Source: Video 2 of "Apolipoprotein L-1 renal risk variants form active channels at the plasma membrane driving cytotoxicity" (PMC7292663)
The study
APOL1 is a channel-forming protein that protects against trypanosomes. Two variants, G1 and G2, are associated with kidney disease; G0 is the comparison variant. The authors express them in cultured mammalian cells and ask how they affect the cells.

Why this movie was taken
To compare cells with APOL1 held in the endoplasmic reticulum (ER) and cells in which it is released. HEK293 cells were co-transfected for 24 hr with RUSH-APOL1 (an ER hook retains tagged APOL1 until biotin frees it) and GCaMP6f (green, brighter when cytoplasmic calcium rises). DRAQ7 (red) is a dye that marks cells whose membrane has lost integrity. Rows: G2 (top), G1, G0 (bottom). Columns are separate small fields: the two left of the thick line appear to be no biotin, the five to the right 80 µM biotin. Widefield, an image every 5 min, about 1 to 18 hr after biotin; the printed clock runs from 01:00:00 to 17:29:24. Scale bar 20 µm.

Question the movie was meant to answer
Do cytoplasmic calcium, cell shape and membrane integrity change over time, and does this depend on the APOL1 variant and on its release from the ER?

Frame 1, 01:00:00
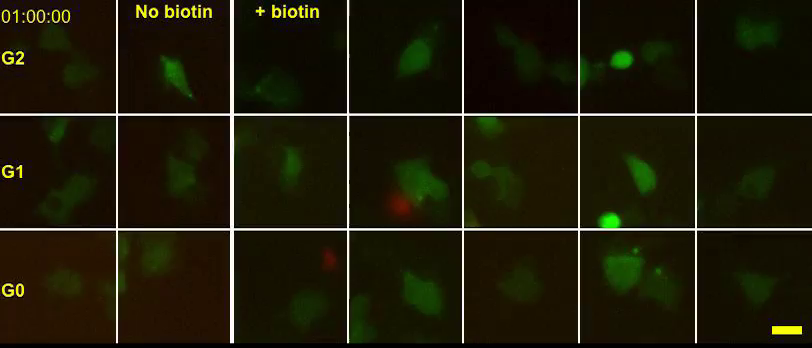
These HEK293 cells make APOL1 that a streptavidin-type hook tethers in the ER, so the channel-forming protein is made but kept from the rest of the secretory route. Biotin competes it off the hook. In other RUSH experiments, cargo typically reaches the Golgi within tens of minutes and the cell surface in an hour or two, so the treated cells here are probably in mid-delivery. A healthy cell pumps calcium out and into the ER, keeping the cytosol near 100 nM against millimolar calcium outside. A cation-conducting APOL1 channel at the surface could break that gradient, which GCaMP6f would report; DRAQ7 stains nuclear DNA only once the plasma membrane fails.

At 1 hr most cells in all three variants, with or without biotin, still look at rest: GCaMP6f is dim and the cells are spread, angular or tapered, so they are attached. Modest differences between cells may just reflect reporter expression or cell thickness. Two biotin-treated cells, one G2 and one G1, are already compact, round and very bright, suggesting high calcium, though rounding also concentrates signal. DRAQ7 marks one cell beside a G1 cell and one in a G0 field, neither clearly GCaMP6f-positive; these probably died earlier, so they say little about release.

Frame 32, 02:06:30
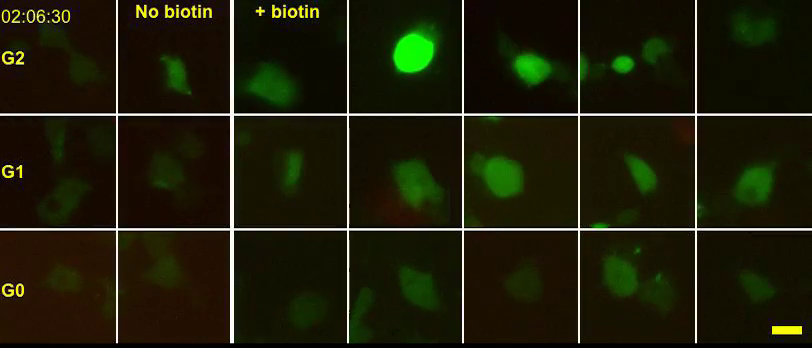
Calcium control is starting to fail in some cells with released G2 or G1, about when the freed channel would be expected at the cell surface. One treated G2 cell brightens slightly by 1:20, jumps by 1:33 while its outline is still irregular, then stays saturated as it becomes smooth and round. Here calcium rises before rounding is complete. A signal held for over half an hour suggests continuing entry, probably through APOL1 at the surface, rather than a brief release from stores, though GCaMP6f cannot identify the source. Rounding probably follows from ion and water gain and a weakened cytoskeleton; glare exaggerates any swelling.

Two other treated G2 cells and two G1 cells brighten more slowly; one of each also rounds up. Uneven timing may reflect different APOL1 doses. Treated G0 and unreleased cells show no sustained rise. The brightening cells remain DRAQ7-negative, so calcium rises while their membranes still exclude the dye.

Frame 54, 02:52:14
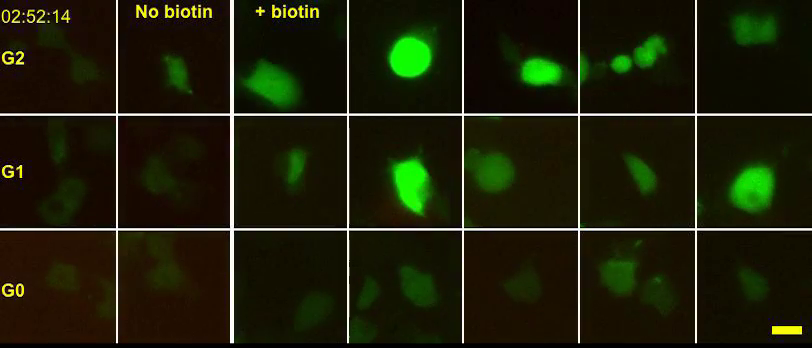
Loss of calcium control spreads to more cells with released G2 or G1, each on its own schedule. One treated G1 cell climbs steeply until about 2:27, then holds its high signal while still tapered until about 2:44, and only then draws in its process and rounds by 2:52. A second climbs slowly, then steeply after 2:36, and is near saturation while still angular. Both support calcium rising before shape fails; the late acceleration suggests that pumps and stores buffer a growing leak until they are overwhelmed. One G2 cell also intensifies and compacts, while another becomes lobed from about 2:30, probably blebbing as its membrane separates from a weakened actin cortex.

The G1 cell that rounded earlier now dims without gaining DRAQ7. Its calcium may be partly recovering, or GCaMP6f may be diluted, bleached or lost; a dye-permeant rupture is not evident. Treated G0 and unreleased cells still show no sustained rise, so the response continues to depend on both variant and release.

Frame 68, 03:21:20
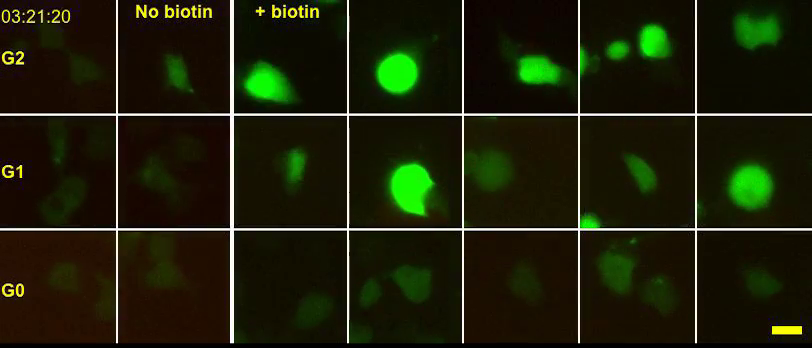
Released G2 and G1 continue to push cells from calcium overload into shape collapse, and the path differs between cells. One treated G2 cell, still climbing slowly until 3:04, brightens sharply by 3:08, bulges on one side at 3:17, then draws into a compact, intense body with a tapered tail by 3:21. Some of that late brightness may come from thickening, but the rise begins while the cell is still spread, again placing calcium first. A neighbouring field's angular G2 cell also brightens steadily without rounding.

The saturated G1 cell rounds more slowly: its upper processes disappear while two pointed corners persist, probably its last adhesions. The lobed G2 cell's protrusions merge into a smooth, brighter oval by 3:17, so the probable blebbing gives way to more general rounding.

Adhesion is already failing in the first G2 cell to round: the saturated sphere slides about half its diameter, uncovering a dim neighbour that stays put. The earlier-rounded G1 cell fades to a low by about 3:17. No responding cell clearly gains DRAQ7, so dye exclusion outlasts shape and grip. Treated G0 and unreleased cells stay dim and attached.

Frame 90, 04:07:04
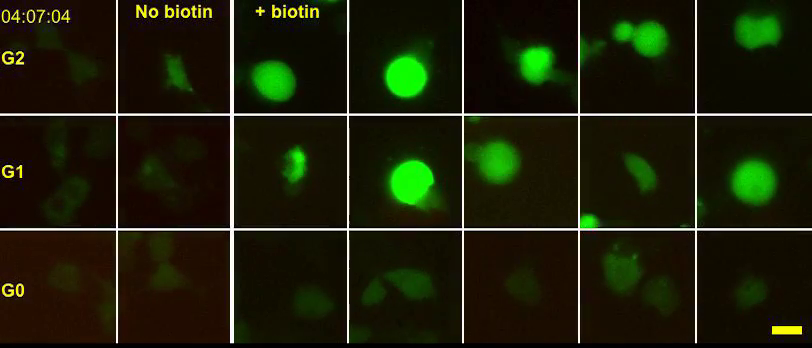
The remaining attachments give way in several calcium-loaded G2 and G1 cells. The saturated G1 cell lets go of its lower corner gradually, mostly after 3:42, and is nearly round by 4:07. One G2 cell withdraws its tail into a smooth oval while dimming slightly. Another pushes out a knob at 3:33 that is gone in the next image, as expected of a bleb that an actin cortex can still pull back, so this cell probably retains ATP and contractility. The loose G2 sphere slides farther from its dim neighbour until about 3:37, then drifts back at constant size, as a poorly held sphere pushed by the medium would.

The round G1 cell that had been fading brightens again from about 3:30 without much change in size. That weakens permanent loss or bleaching of GCaMP6f as the cause of the fade, and suggests partial calcium recovery followed by renewed overload, though a focus shift could contribute. A once-lobed G2 sphere begins a similar fade. A small G1 cell becomes brighter and patchier.

One bright G2 cell remains angular, so high signal does not immediately force rounding. Responders still lack clear DRAQ7. Treated G0 and unreleased cells stay dim.

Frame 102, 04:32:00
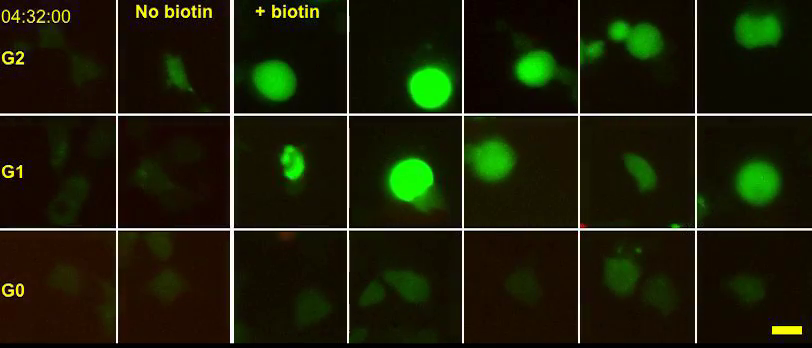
Grip weakens further in the loose G2 sphere. Saturated, round and back near its old place at 4:19, it then shifts well over half its diameter by 4:32 without changing size. Its repeated slides in different directions fit a sphere held by few contacts and pushed by medium flow rather than crawling. The saturated G1 cell stays beside its dim neighbour, so overload does not free every cell at the same pace.

Other responders can still change shape. The small, patchy G1 cell repeatedly throws out and withdraws knobs, probably actomyosin-driven blebbing that needs ATP, and ends as a bright crescent around a darker area, perhaps the nucleus or a vacuole. One G2 cell lengthens by 4:15, then becomes more compact, while the angular G2 cell's corners soften into two lobes. The once-lobed G2 sphere keeps fading without rupture, so its calcium may be partly recovering.

DRAQ7 appears at the edges of one G1 and one G0 field, probably in dead cells drifting in; the followed responders remain negative. Treated G0 and unreleased cells adjust their outlines without sustained brightening.

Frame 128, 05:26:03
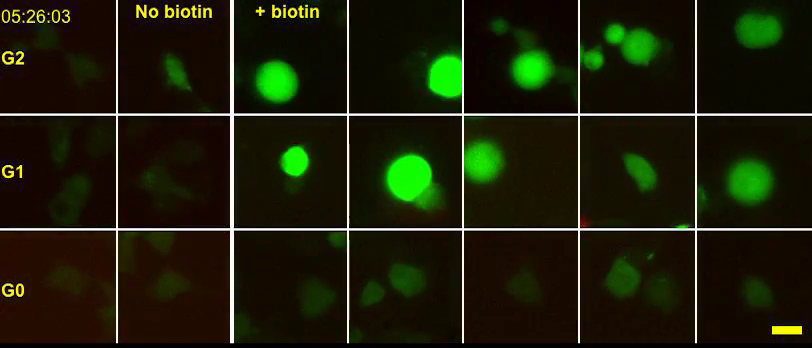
Released G2 and G1 cells now mostly hold a calcium-loaded, rounded state instead of rupturing: they stay bright and DRAQ7-negative, some for hours, so any APOL1 leak still admits ions without letting the dye through. The small G1 cell stops throwing out knobs, fills its crescent by about 5:05 and becomes a smooth, near-saturated sphere by 5:17. Its cortex has probably lost the contractile force for blebbing, perhaps as ATP runs down, though the frames cannot show this. The two-lobed G2 cell also smooths into an oval.

The loose G2 sphere drifts one way, then back and upward, at constant size. That wandering fits passive movement after adhesion fails. A round G1 cell shifts too, while another very bright cell passes beside it.

One treated G1 cell, steady since the start, begins a slow GCaMP6f climb from about 4:45 while still tapered and attached, so the delay before calcium control slips can reach several hours within one variant. Treated G0 cells stay dim and attached, one drawing in its elongated outline without a calcium rise; a DRAQ7-positive body only passes through a G0 field. Unreleased cells change little.

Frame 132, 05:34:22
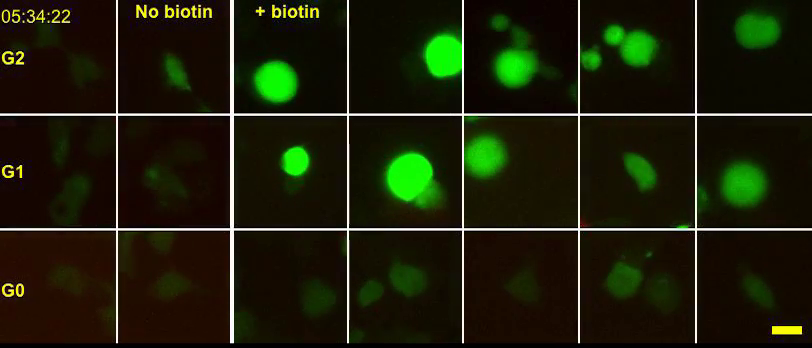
Adhesion is now failing in a second G2 cell, while calcium stays high in the released G2 and G1 cells. This bright, round cell slides sideways by almost its radius within about eight minutes, while its dim neighbours stay put, so the cell itself has moved. Two of those smaller neighbours are now brightening in turn, so calcium overload is reaching cells beside the earlier responder. The saturated G2 sphere keeps drifting upward, and two round G1 cells shift slightly in different directions. Independent movement at nearly constant size fits loosely held cells nudged by the medium. The saturated G1 cell barely moves and keeps a slight point on its underside, perhaps a last attachment.

One treated G0 cell does the opposite: it stretches from a compact outline into a spindle with no clear GCaMP6f rise. Its earlier retraction therefore looks like ordinary reversible remodelling, which needs working adhesions and cytoskeleton.

No responding cell gains DRAQ7, so loss of grip still comes without dye-permeable rupture. Unreleased cells stay dim and attached.

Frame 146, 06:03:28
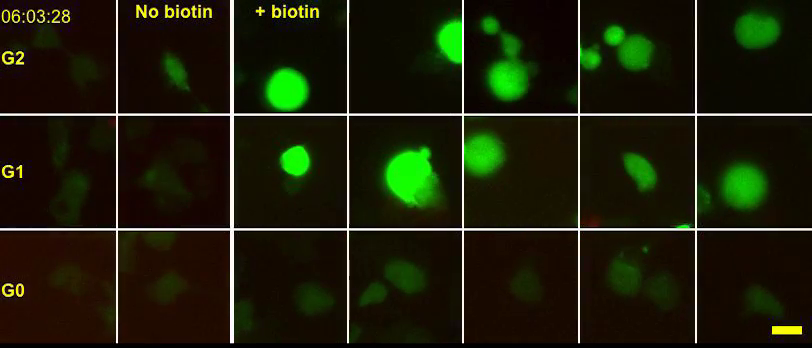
The saturated G1 cell's membrane is now giving way locally while the cell still excludes DRAQ7. A knob is present on its upper side by 5:42 and is still there at 6:03, while smaller bumps roughen its underside. Earlier blebs in other responders were pulled back within minutes. This one lasts at least 20 minutes, so the cortex beneath it has probably lost the actomyosin, or the ATP, needed to retract it. The dim zone beside the cell also widens and brightens from 5:38; this could be the neighbour or a broad, thin bleb, since glare hides the boundary.

Released G2 cells keep losing their grip. The saturated sphere drifts partly out of its field, a second slides steadily, and a third moves away from its smaller neighbours after 5:51. Those two neighbours keep brightening, so overload continues to spread to late responders.

The tapered G1 cell stays attached while its GCaMP6f climbs gradually; the slow rise suggests a small leak that its pumps nearly match. The G0 spindle shortens again without a calcium rise, consistent with reversible remodelling. Unreleased cells remain dim.

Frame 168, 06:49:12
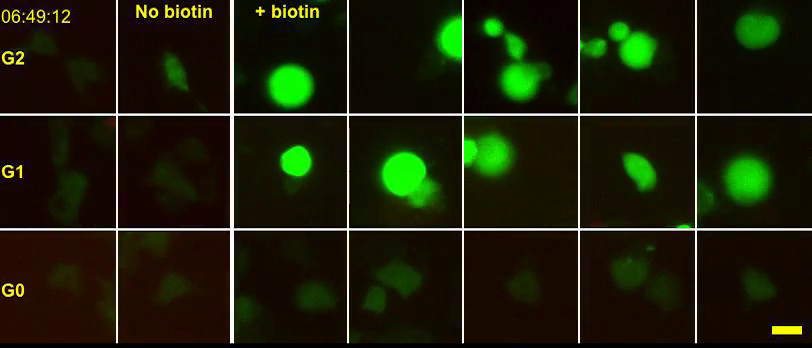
The saturated G1 cell clears its surface without rupturing. Its knob persists to about 6:15, then is gone by 6:24 as the rough underside smooths and the cell becomes a clean sphere, still DRAQ7-negative. This weakens my earlier reading that the cortex had lost its ability to retract blebs: the knob may have been pulled back slowly, merged into a tense, swelling surface, or pinched off. The dim body beside it now stands apart more clearly, favouring a neighbour over a broad bleb.

Calcium control worsens elsewhere. An already rounded G2 cell brightens distinctly between 6:24 and 6:32 and stays bright, keeping a blunt corner or two. The two small neighbours of another G2 cell approach saturation. The tapered G1 cell climbs faster, to about twice its early signal by 6:40, while keeping its outline and place, so thickening is an unlikely cause.

A dim tongue beside one G2 cell is longest near 6:32, then shortens; it could be a thin bleb or a neighbour uncovered as the loose sphere rocks away and back.

Treated G0 cells reshape their edges without sustained brightening, while a DRAQ7-positive speck only passes by. Unreleased cells stay dim.

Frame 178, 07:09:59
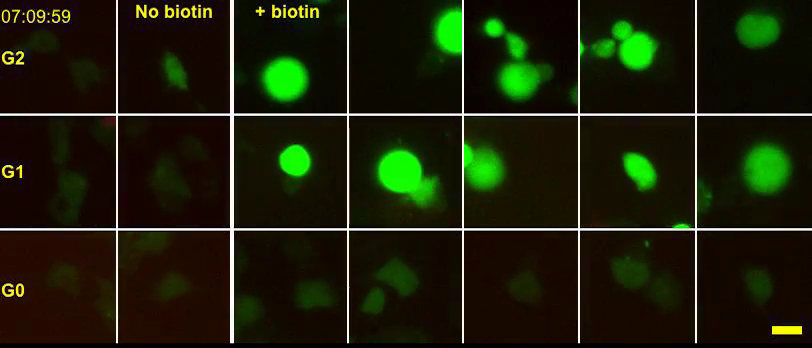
The tapered G1 cell, which began its calcium climb two hours ago, now nears saturation: GCaMP6f keeps rising from 6:49 to 7:10 and reaches more than twice its early level, while the cell holds its pointed outline and place. Because the shape hardly changes, thickening is an unlikely cause, and this again puts calcium ahead of rounding. A climb drawn out over more than two hours suggests a small APOL1 leak that slowly outgrows the pumps, perhaps from a lower dose.

The G2 cell that brightened recently also intensifies slightly and keeps a small blunt corner, perhaps a last attachment.

One pale, round G1 cell wanders back and forth, turns slightly egg-shaped around 7:01 to 7:05, then is round again as it shifts away from its dim neighbour. This could be a loose cell rolling or a weak cortex deforming. Responders still exclude DRAQ7. Treated G0 cells keep remodelling their edges without a calcium rise, and unreleased cells stay dim.

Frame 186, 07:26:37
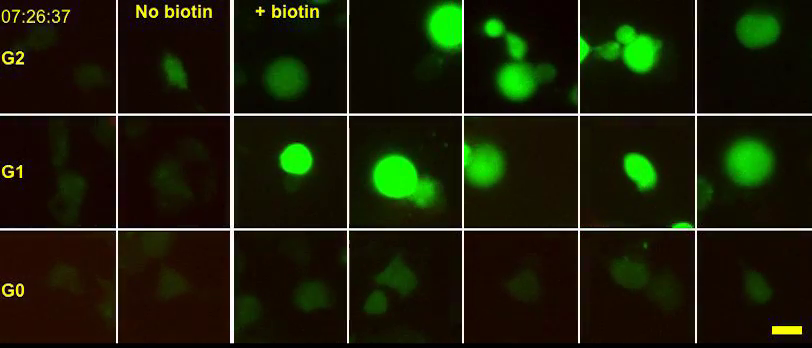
One round, calcium-loaded G2 cell has probably just lost its membrane barrier. It stays saturated through 7:22, then dims sharply by 7:26 with almost no change in size or place, unlike the gradual, reversible fade of the earlier G1 cell. Sudden recovery of calcium control after such overload is unlikely. More likely GCaMP6f is escaping through a large breach, leaving a faint, even remainder. DRAQ7, which is smaller, should then enter and bind DNA, but no nuclear signal shows yet, so rupture remains unconfirmed; a fast fall in calcium is still possible.

The slow G1 responder now begins to lose shape: its tapered body fills out into a bright oval with only a small tip left at one end. This again places rounding after its calcium rise.

The loose G2 sphere drifts back into its field, and round G1 cells shift slightly. Treated G0 cells sharpen their corners without brightening, and unreleased cells stay dim.

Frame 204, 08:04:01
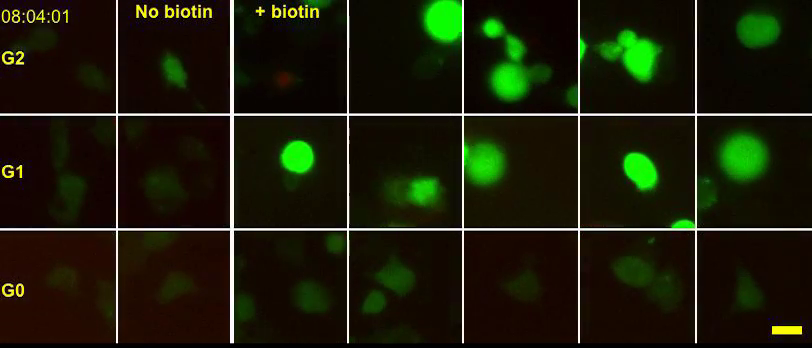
The dimming G2 cell has now ruptured: its remaining GCaMP6f signal almost disappears by 7:30, and a faint DRAQ7 spot appears in its place by 7:39, then strengthens to 8:04. This order confirms last note's suspicion. The breach first let the much larger GCaMP6f protein out, then DRAQ7 built up on nuclear DNA. The spot is much smaller than the former sphere, so it is probably a shrunken nucleus, and lytic death here ends a long calcium-loaded phase.

The saturated G1 sphere probably follows. It slips downward by 7:39 and stays bright through 7:55, but by 8:04 only a faint haze remains, with no clear DRAQ7 yet. A similar lag is expected after lysis, though it could have floated off. The bright body beside it survives, confirming a separate neighbour rather than a bleb.

One bright G2 cell stretches to a blunt point from about 7:51, perhaps a bulge of weakened cortex. Treated G0 and unreleased cells stay dim and attached.

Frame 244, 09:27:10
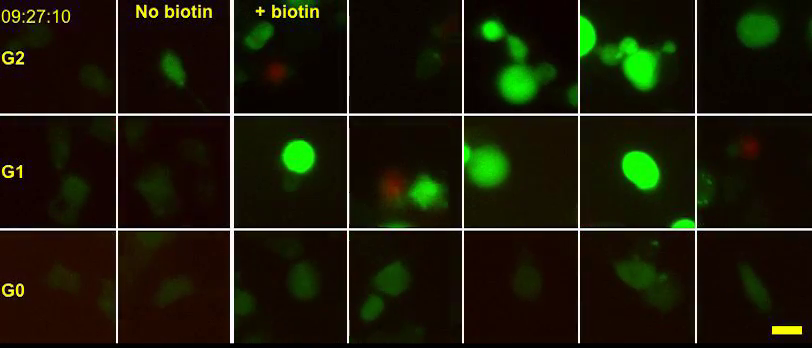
Lysis now ends the calcium-loaded phase in more cells with released G2 or G1. The saturated G1 sphere that vanished last time did rupture rather than float off: DRAQ7 appears in its place by 8:16 and peaks near 8:28, while its nucleus later looks more diffuse. A large, pale, round G1 cell is intact at 8:16 but nearly empty of GCaMP6f by 8:28, and a compact DRAQ7 spot is visible there by 8:33 and builds up. The loose G2 sphere dims at unchanged size by 8:58 and is gone by 9:10, with only a faint DRAQ7 signal nearby at 9:27, so its rupture is probable. In these cells GCaMP6f is lost within minutes but DRAQ7 builds over tens of minutes, probably because the protein pours out through a large breach while dye accumulates on DNA.

Another bright G2 cell extends a small bulb on a thin neck from 8:45 that persists, probably a bleb its cortex cannot retract. A two-lobed G2 cell brightens beside a dead nucleus, either newly overloaded or moving into view. The slow G1 responder rounds further. Treated G0 cells remodel, one into a spindle, without a calcium rise; unreleased cells stay dim and attached.

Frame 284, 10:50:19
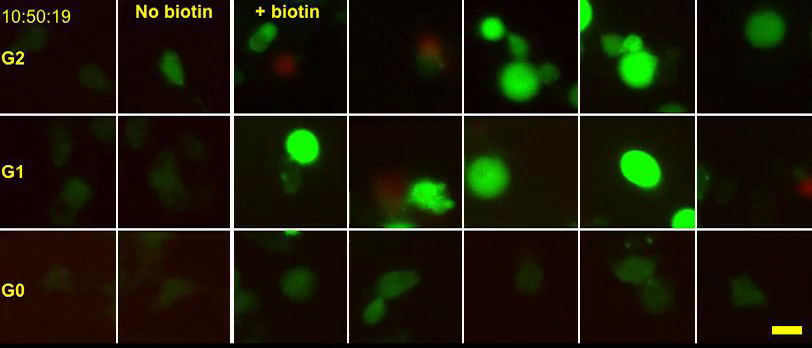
No further responder clearly ruptures in this interval, but the calcium-loaded cells keep failing mechanically. The G1 cell beside the lysed sphere turns from a rough-edged body into a cluster of bright knobs, mostly from 10:21. Its membrane is probably blebbing off a weakened cortex. It still holds GCaMP6f and excludes DRAQ7, while the dead nucleus beside it fades and spreads, perhaps through chromatin breakdown or defocus.

The necked bulb on the G2 cell loses its visible neck, then fades where it lies from about 10:00 to 10:40, while the cell becomes nearly round by 10:50. Because the bulb dims in place rather than moving back to the cell, it was probably pinched off and slowly lost its GCaMP6f or calcium signal. The DRAQ7 body near the vanished G2 sphere moves in and strengthens from 10:08, supporting that cell's rupture.

The slow G1 responder stays saturated and intact. Followed G0 cells remain dim, one repeatedly switching between spindle and angular shapes. A bright body just enters the edge of a G0 field, too little to interpret. Unreleased cells stay attached.

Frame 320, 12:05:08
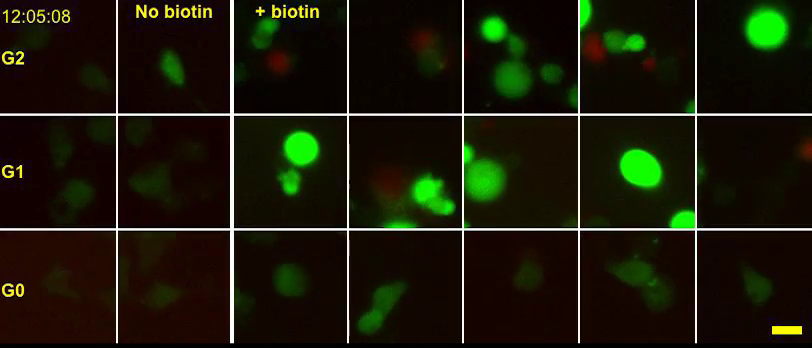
Lysis resumes among the calcium-loaded G2 cells. One large saturated sphere is intact at 11:56, but by 12:05 its GCaMP6f is gone and a small DRAQ7 spot, probably its nucleus, sits within its former outline. DRAQ7 appears sooner here than in several earlier deaths. The larger DRAQ7 body nearby drifted in from 11:02, so it is a separate dead cell. Another G2 sphere dims sharply after 11:52 at nearly the same size and lacks DRAQ7; it may be starting to rupture, though falling calcium could look similar. The dim body long seen beside it now stands apart as a small round cell, so it was a neighbour rather than a bleb.

New overload also continues. A round G2 cell held at moderate signal brightens in two steps, by 11:06 and again by 11:31, when it saturates without moving, suggesting that its remaining calcium control failed. The dim neighbour of a saturated G1 sphere brightens from about 11:10 and becomes knobbed, probably by blebbing. The other G1 cell's many knobs consolidate into fewer, broader lobes.

Followed G0 cells still change shape without sustained brightening, and unreleased cells stay dim.

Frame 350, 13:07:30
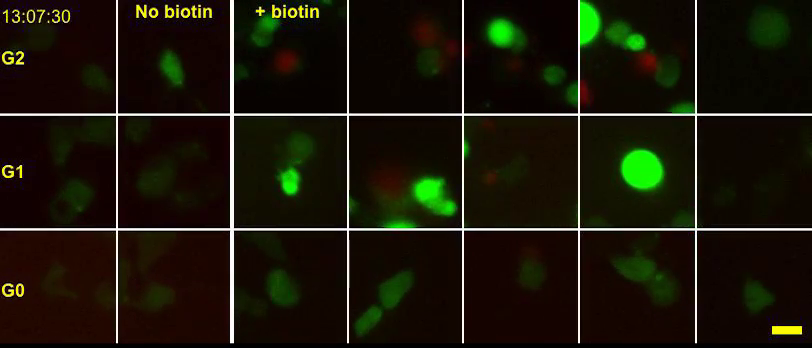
Lysis now overtakes many of the cells with released G2 or G1. The G2 sphere that began dimming last time was rupturing: its GCaMP6f drains away by about 12:46 and a faint DRAQ7 spot sits in its place by 13:07. A large, pale G1 sphere follows, fading from about 12:26 to 12:46 before weak DRAQ7 appears from 12:55. These losses take longer than the earlier ones; a smaller breach, or calcium falling first, could prolong the fade.

One saturated G2 sphere swells before it fails, its apparent diameter growing from about 28 to 33 µm between 12:13 and 12:54, as expected if ions and water keep entering, although glare may add to it. It and two G1 spheres are bright at 12:55 but faint by 13:07, without DRAQ7, so they have probably just ruptured. DRAQ7 also strengthens in the G2 cell that lysed by 12:05.

The saturated oval G1 cell becomes rounder and slightly larger yet stays intact. Treated G0 cells still remodel without sustained brightening; faint DRAQ7 starts to build from about 12:20 over a very dim body touching one of them, probably a dying neighbour. Unreleased cells stay dim.

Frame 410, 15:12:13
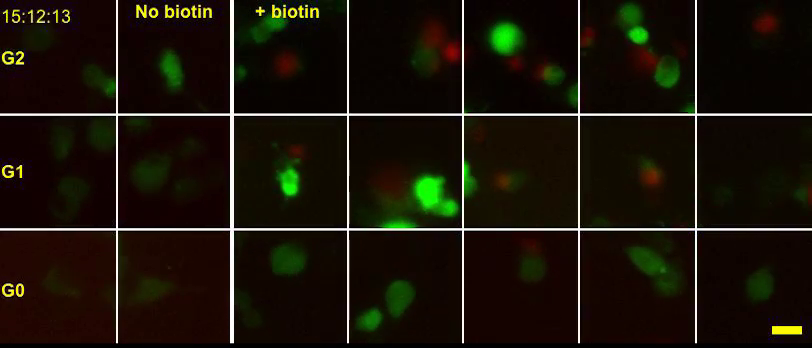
Lysis now claims the slow G1 responder, more than eight hours after its calcium began climbing. Saturated and intact at 13:11, it has lost its sphere by about 13:20. DRAQ7 then builds in its place to about 14:30, beside a faint GCaMP6f remnant that could be trapped protein or a dim neighbour. A late calcium overload thus reached the same end as the early ones.

DRAQ7 also confirms the suspected ruptures of the G2 sphere that had just faded and of the G1 cell above the knobbed one, as each loses its remaining GCaMP6f. Another saturated G2 sphere disappears between 14:09 and 14:30; compact DRAQ7 nearby by 14:51 makes rupture probable.

Not all overlap means death: dead nuclei shift onto a moderate G2 and a dim G1 cell, which keep their GCaMP6f. The two knobbed G1 cells still exclude dye, so blebbing need not mean imminent lysis.

Treated G0 cells remodel, one from triangle to spindle to oval, without sustained brightening, while DRAQ7 keeps building slowly over the dim body beside one of them. A brighter cell appears beside an unreleased G2 cell, probably by drifting in; the other unreleased cells stay dim.

